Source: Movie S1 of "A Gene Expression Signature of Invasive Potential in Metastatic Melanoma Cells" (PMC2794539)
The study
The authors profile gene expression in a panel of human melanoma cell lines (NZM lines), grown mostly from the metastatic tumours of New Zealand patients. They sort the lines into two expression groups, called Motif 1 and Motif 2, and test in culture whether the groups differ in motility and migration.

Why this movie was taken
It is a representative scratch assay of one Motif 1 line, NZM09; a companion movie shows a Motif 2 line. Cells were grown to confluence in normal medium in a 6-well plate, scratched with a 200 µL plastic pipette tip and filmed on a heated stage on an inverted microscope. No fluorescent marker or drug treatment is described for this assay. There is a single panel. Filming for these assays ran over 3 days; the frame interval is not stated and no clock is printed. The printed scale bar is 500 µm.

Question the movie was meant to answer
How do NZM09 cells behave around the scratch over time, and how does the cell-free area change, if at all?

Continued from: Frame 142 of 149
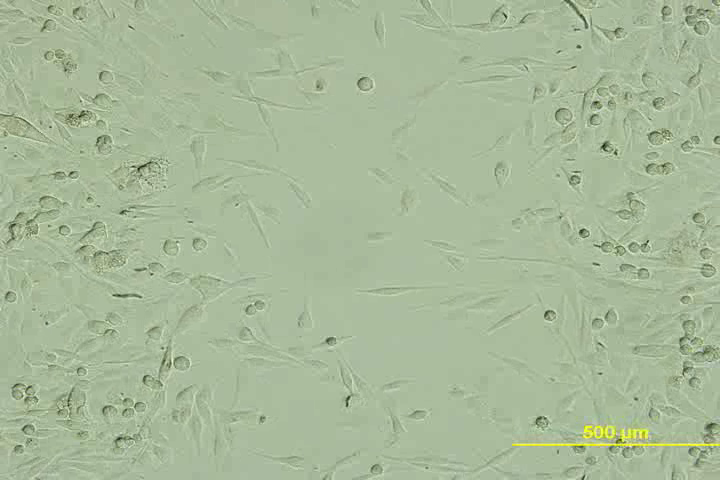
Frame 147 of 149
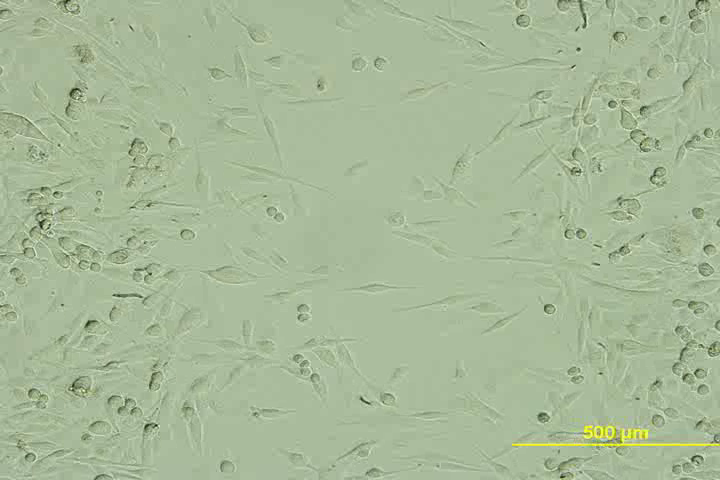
NZM09 cells are dividing in a burst along the left front and inside the gap, so the strip is being populated by single cells and their daughters rather than sealed by a sheet. A tapered lower-gap cell rounded within one frame and was a doublet the next; a mid-gap spindle took about two frames, roughly 1 h if filming spans three days. The round upper-gap cell also divided, yet its daughters remain round about 50 µm apart, so re-adhesion is slower here than in most gap divisions. Of the two round left-front cells, one probably became a doublet while the other is still single, keeping mitotic timing variable.

Crawling adds less: one right-front cell moved about 95 µm inward, mostly early, leaving a thin tail, while several spindles barely shifted. In the left bank, the ragged body split into granular clumps, supporting death; a nearby granular mass gave way to smooth round bodies, perhaps division or neighbours emerging. Weakly attached, loosely directed cells now cover roughly 36 to 49% of the middle half of the strip, still without a continuous front.

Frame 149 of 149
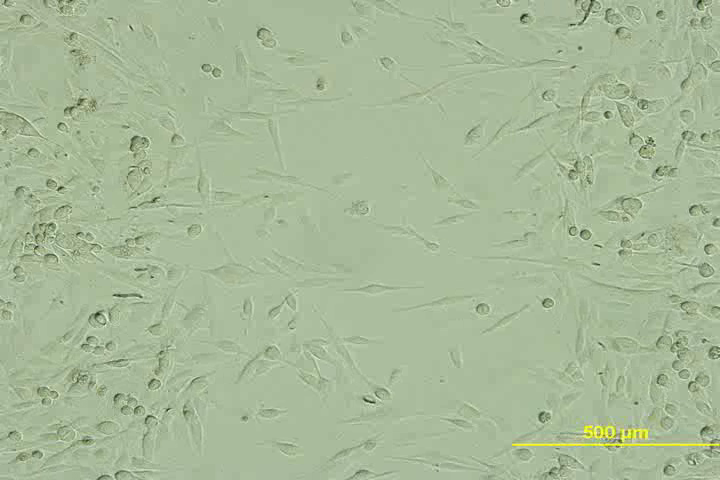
NZM09 cells end the movie still dividing and respreading, leaving a strip peppered with single cells and short chains rather than healed. The slow upper-gap daughters finally flattened and moved to over 100 µm apart, so their re-adhesion was delayed, not failed; the mid-gap and lower-gap doublets also respread. Two tapered upper-left gap cells rounded and became doublets within two frames, about 1 h if filming spans three days. In the left bank, two touching round cells became four within one frame, perhaps near-synchronous sisters, while an older round quartet stayed round.

A large round left-bank cell broke into granular fragments, favouring death. One ragged mid-gap cell shifted about 85 µm toward the left bank and a right-front cell moved similarly along the scratch, so motion remains undirected.

Overall, NZM09 cells crawl and proliferate but form no cohesive front, probably because their cell-cell attachment is weak. Reversals, sideways runs and cell death slow the filling without cancelling it: the middle half of the strip went from bare to roughly 40 to 50% covered, and a typical longest bare stretch across it is now about 250 µm, so the scratch is partly filled but not closed.

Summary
NZM09 melanoma cells repopulate a scratch as loosely associated individuals, combining crawling with division. Times assume the film spans three days; if it shares its frame interval with the longer companion film, it lasted nearer two and speeds would be higher. At frame 1, two banks faced about 1.5 mm of nearly bare plastic. By frame 20 (about 9 h) both edges had advanced 100–150 µm, and by frame 39 (about 18 h) single cells were leaving the left bank. Crawlers reached roughly 25–100 µm/h but often stalled, reversed or moved along the scratch. From about frame 60 (29 h), invaders rounded, divided and usually respread within 1–2 h, so cells already inside the gap became sources of new ones. Granular breakup in the banks suggests some death. By frame 149 the dense banks had advanced very roughly 300–400 µm each. Cells covered under 1% of the middle half of the strip at frame 39, roughly 16–23% at frame 109 and 40–50% at the end, with the steadiest gain after frame 129. Weak cell-cell adhesion probably explains the lack of a sheet; outward spread from crowded banks could produce net entry without a directional cue.

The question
The movie answers this clearly for behaviour and partly for mechanism. NZM09 cells enter the scratch singly and divide there, and the cell-free area shrinks substantially without confluent closure. Frames 1, 20 and 39 show early entry; frames 58–86 show reversals and divisions within the gap; frames 104–109 show sparse bridging of the lower strip. Comparing frames 1 and 149 shows the net result: the continuous bare strip has become patches between scattered cells, a typical longest bare stretch being about 250 µm. In the companion movie, NZM42 banks advance slowly as compact edges, from about 1.4 to 1.0 mm apart over 226 frames, with only a few cells leaving and the centre still bare. Proliferation was not blocked, so its share cannot be separated from migration. One field of one line cannot establish a Motif 1 trait.

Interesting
First, mitotic duration and outcome varied. One gap cell stayed round about 6 h before dividing (frames 94–106), and very large cells apparently gave three or four bodies (frames 98, 126). One upper-gap cell cleaved raggedly, yet its probable daughters came apart only about 8 h later (frames 70–87). This could mean spindle-checkpoint delay, polyploidy, extra centrosomes or faulty cytokinesis. I am confident of the delay, less of multipolarity, because neighbours overlap. Histone and tubulin reporters with centrosome staining would test it.

Second, daughters in crowded left-bank clusters often stayed round (frames 134–149), whereas most gap daughters respread quickly. Crowding may limit re-adhesion, although detachment or death is possible. I am moderately confident; plating at graded densities with adhesion and viability reporters would test it.

Third, spindles aligned end to end in the lower gap (frames 104, 120), and these chains later separated or re-formed (frames 134–138). Transient contacts or deposited matrix might guide them, but chance alignment remains possible. I am unsure; tracking, N-cadherin perturbation and fibronectin staining would help.

